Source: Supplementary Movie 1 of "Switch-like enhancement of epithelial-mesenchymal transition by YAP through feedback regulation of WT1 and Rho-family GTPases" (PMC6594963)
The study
The authors grow sheets of MDCK cells (a dog kidney epithelial line) inside a stencil, lift the stencil so that the sheet is free to expand, and test how the fine texture of the surface under the cells affects the sheet and its cells. The textured surface, called NRA (nanostructured ridge array), is a polymer with parallel ridges 800 nm wide, 800 nm apart and 800 nm high, meant to imitate aligned matrix fibres. The control is a flat surface of the same polymer.

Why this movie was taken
It is part of the basic comparison of unperturbed sheets on the two surfaces. Left column: flat; right column: NRA. Top row: phase-contrast images, no fluorescent marker. Bottom row: tracks of individual cells, coloured by speed over each time interval (blue 0 to dark red above 55 µm/h). The dashed line appears to mark the starting sheet edge, with cell-free surface above it; it is not labelled. Ridge direction is not marked. 18 frames, 20 min apart, printed clock 20 to 360 min. Scale bar 100 µm.

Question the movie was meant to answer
How do cells at different distances from the sheet edge move on each surface, and does the sheet front differ between them?

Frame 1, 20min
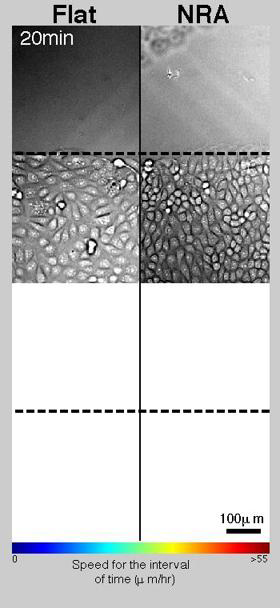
These MDCK cells form an epithelial sheet, each gripping the polymer through integrin adhesions and its neighbours through E-cadherin junctions tied to actomyosin. In other work with this line, removing a barrier lets edge cells extend lamellipodia into the free space, while rows behind crawl too and are coupled to them by forces across junctions; motion often spreads inward from the edge over hours. Ridges add a directional cue, because adhesions and actin bundles tend to align along them (contact guidance). The experiment asks whether that cue changes how edge and deeper cells move, and how the front advances.

At 20 min both sheets are confluent and still end about at the dashed line, with only faint, thin protrusions just past it in places, so expansion has barely begun. The cells already differ: on flat they are broad, well spread and variably oriented, some lying parallel to the edge, whereas on NRA they are smaller and more crowded, and many are elongated toward the free space. That suggests ridges running roughly perpendicular to the edge, though their direction is not marked. Clusters of rounded, bright cells on NRA are probably less spread, and a few may be dividing or dying. The difference in crowding matters, since density alone can alter motility. No tracks exist yet, so speed is still unknown.

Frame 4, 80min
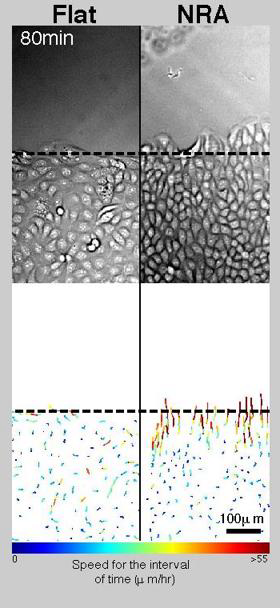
The NRA sheet has begun to expand, led by its outermost cells, while the flat sheet has hardly advanced. On NRA, edge cells have elongated and spread into the free space, almost 100 µm past the line at the furthest point. The tracks, many above 55 µm/h, run nearly parallel and outward, which supports ridges perpendicular to the edge. In this paper's actin movie, bundles in marginal and submarginal NRA cells lie parallel along one axis, so ridges probably align the actin that makes protrusion persistent, though release of crowding could also drive this. The 40 min image repeats the 20 min one, so the apparent leap at 60 min hides a more gradual start.

The fast zone reaches only about 100 µm inward, and deeper NRA cells barely move, so outward motion has not yet spread through the sheet. The front is uneven, with advancing groups flanking a concave stretch that lags near the line. Most rounded clusters have paled. Another movie of the paper shows this same sheet at 40 min with the clustered cells still in place, so they probably flattened and were not shed.

On flat, cells wander in mixed directions, with a few fast ones deep inside and one shallow bulge about 30 µm out; one interior cell rounds up and divides between 60 and 80 min. Free space alone has not yet organized these cells.

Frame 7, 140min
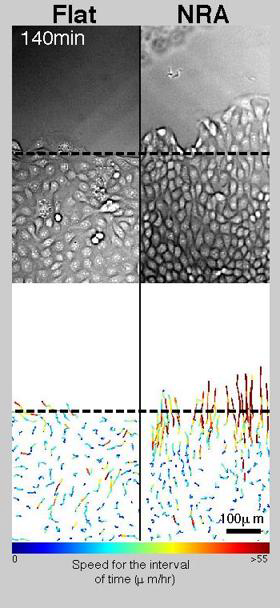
The NRA sheet keeps expanding, but unevenly. Its leading flank advances about 70 µm this hour, to roughly 160 µm past the line, and its cells spread and lengthen outward. The smaller lobe gains only about 20 µm, and the notch between them stays pinned at the line, edged by bright, probably thick cells. A contractile actomyosin edge or weak protrusion could hold it; shared ridges alone cannot explain this variation.

Fast, parallel tracks remain concentrated near the front. Slower outward tracks now reach somewhat deeper, as expected if moving cells pull on followers or free space behind them, but most interior cells still lag. Several rounded NRA cells become paired daughters within 20 min, so division continues during migration; isolated fast deep tracks may partly reflect daughters separating.

On flat, edge cells venture only about 40 µm out, often obliquely. Deeper neighbours share local diagonal streams, so these cells are motile and locally coordinated but not organized toward free space.

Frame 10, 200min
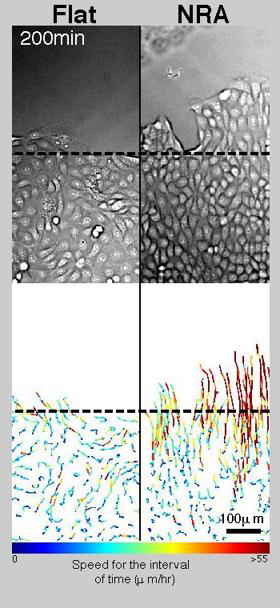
The NRA sheet is now drawing in deeper cells, mainly behind its fastest front. The leading flank gains roughly 60 µm, reaching about 220 µm past the line, and beneath it cells 200–280 µm inside the original edge now move outward at nearly 30 µm/h, when an hour earlier they averaged under 10. Followers could be pulled through E-cadherin junctions or be crawling into space opened by the cells ahead; tracks cannot separate these. Cells in this flank are broader than deep ones, as expected if the sheet thins as it stretches.

The smaller lobe advances more slowly, and the notch stays pinned. Beside it, some tracks bend from the shared axis toward open space, so ridges bias direction without fully dictating it. A deep rounded cell splits in two between 180 and 200 min.

On flat, one broad, granular cell now leads the bulge, its thin lamellipodium roughly 80 µm out and its body about 40 µm past the line, while other cells follow and the rest of the edge holds. In other MDCK sheets freed from confinement, leader cells with prominent lamellipodia likewise head outgrowths, and followers pull on them beforehand (PMC6110746); no force is measured here. Deeper flat cells show no outward fast zone.

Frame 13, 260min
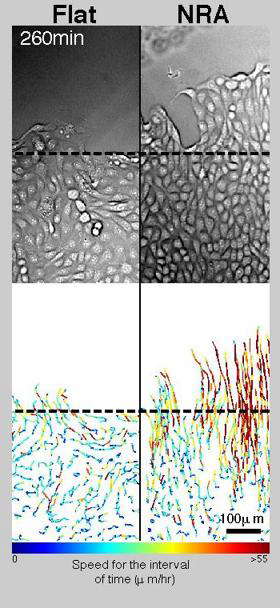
The leading part of the NRA sheet now moves almost as a block, and deep cells keep pace with those near the front. Beneath the flank, cells move outward at about 40–50 µm/h from the front to 200 µm inside the original edge, and only slightly slower, near 37 µm/h, deeper still. Recruitment has therefore passed through most of the visible sheet there, by pulling across junctions or by crawling into freed space. The furthest point gains about 40 µm, to roughly 260 µm past the line. Behind the notch and small lobe, near-edge cells have slowed to about 10 µm/h, so the drag is local.

A thin extension from the flank reaches sideways toward that lobe, while the notch base creeps out only about 10 µm. Open space can therefore draw protrusion across the presumed ridge axis. Bright, edge-parallel cells line part of the front; actomyosin tension might be restraining it there, but cell rounding also adds brightness. In the flank, a rounded cell becomes a pair by 260 min, so division continues among migrating cells.

On flat, the granular leader cell carries the bulge onward, its body gaining about 30 µm, and cells bunch behind it. Edge cells beside the bulge drift along the edge toward it at roughly 10 µm/h, so it draws on neighbours. Three adjacent interior cells round up by 260 min, probably for mitosis.

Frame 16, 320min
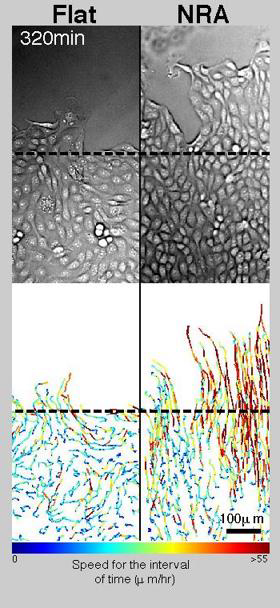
The NRA sheet keeps advancing along the presumed ridge axis without sealing its gap. The thin extension from the leading flank moves outward with the front, and the notch mouth widens. Its cell probably sensed open space sideways while ridges and followers kept it heading out; the tracks beside it are fast and lean only slightly toward the gap. One cell reaches roughly 320 µm past the line, most of the flank gains about 40 µm, and the notch base still creeps.

Beneath the flank, cells at every visible depth move outward at about 35–43 µm/h, so the early gradient from fast edge to still interior has gone there. Behind the notch and lobe, near-edge cells move at only about 8 µm/h while deeper ones make 15–20; tissue may be bunching against the stalled edge. Several NRA cells round up or pair, so division persists.

On flat, the granular leader takes the bulge further, its body about 105 µm out, with a faint lamellipodium ahead. Some cells behind it point outward, and beside the bulge edge-near cells keep drifting toward it. Elsewhere the edge mostly holds, though one cell has begun to spread past it. The rounded trio pairs by 280 min and flattens, supporting mitosis; a bright, dark-rimmed pair nearby has persisted since the first frame, too long for division, so it is probably extruded or dying cells.

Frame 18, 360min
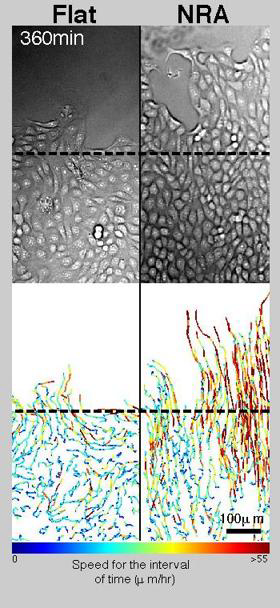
The NRA sheet is still expanding, and its lagging notch has at last begun to move. The base of the notch advances roughly 30–35 µm in 40 min, after hours of creeping, and near-edge cells behind the notch and lobe speed up from about 8 to nearly 20 µm/h. Whatever restrained this stretch has therefore weakened, or the cells behind now push or crawl harder; forward pull from neighbouring cells could also explain it. Most of the flank gains a similar distance on outward tracks, and its furthest cells stand about 350 µm past the line, while the small lobe's tracks barely lengthen. A thin, curved extension again reaches sideways from the flank, but no bridge across the gap is clear.

Just past the line, a rounded NRA cell becomes two between 320 and 340 min, though six hours of nearly parallel migration is too fast and directed to be driven by division alone.

On flat, the leader and its bulge gain only about 20 µm, and the cell spreading from the previously static edge reaches further out. One deep rounded pair flattens, consistent with mitosis, but the bright, dark-rimmed pair is unchanged after the whole recording, as expected of dead or extruded cells. Flat cells remain motile but weakly outward-directed; NRA's initial crowding still confounds attributing the whole difference to ridges.

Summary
MDCK cells crawl by gripping the polymer through integrins, while E-cadherin junctions let neighbours pull on each other. At 20 min both sheets ended near the dashed line, but NRA cells were smaller and about 1.6 times denser. By 80 min NRA edge cells were moving outward on nearly parallel tracks, probably because ridges perpendicular to the edge align their actin. The furthest NRA cells stood about 160 µm past the line at 140 min, 220 at 200, 260 at 260 and 350 at 360; the flank as a whole slowed from about 70 to 35–40 µm/h. Recruitment spread inward until, by 260 min, cells beneath the flank moved at similar speeds at nearly all visible depths. A smaller lobe lagged, and the notch crept until it advanced after 320 min. Cells divided throughout, too rarely and locally to drive this expansion. Flat cells stayed motile in oblique local streams; one granular leader cell took a bulge to roughly 140 µm, drawing in neighbours, while much of the edge held near the line.

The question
The movie answers partly. On NRA, speed and outward alignment first fell steeply with depth: about 65 µm/h near the flank's front, almost none 200 µm inside. Cells 200–280 µm inside then rose from under 10 µm/h (80–140 min) to nearly 30 (by 200) and about 40 (260–320), so beneath the flank the gradient largely vanished; behind the notch and lobe, near-edge cells slowed to about 10. On flat, near-edge cells drifted outward at only about 10–20 µm/h, chiefly at the bulge, and deeper cells had no lasting shared outward direction. The fronts clearly differ: NRA advances far but unevenly, flat little. The cause is less clear. There is one field per surface, initial crowding differs and ridge direction is unmarked. In the paper's companion movies, an NRA sheet given an E-cadherin inhibitor still advances far, so full junctional pulling may not be essential.

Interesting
First, the NRA notch stays near the line for hours, then advances about 30–35 µm between 320 and 360 min. A contractile actomyosin edge may have restrained it; in a companion movie, a ROCK-inhibited NRA sheet forms no such deep notch, which fits, but that is one field and weak local protrusion remains possible. Live myosin imaging and laser cuts along the notch would test this.

Second, NRA flank cells extend sideways, and some tracks lean toward the gap. Open space probably competes with contact guidance; the bending is clear, its cause uncertain. Gaps cut at set angles to the ridges, with Rac inhibited, would help.

Third, rounded NRA clusters pale as expansion starts while their cells stay in place, so they probably spread. Stored crowding might help drive the front, but it is not sufficient: a YAP-knockdown NRA sheet, denser than this flat one, advances far less in a companion movie. Matching starting densities and measuring cell area and traction would separate crowding from ridge effects.

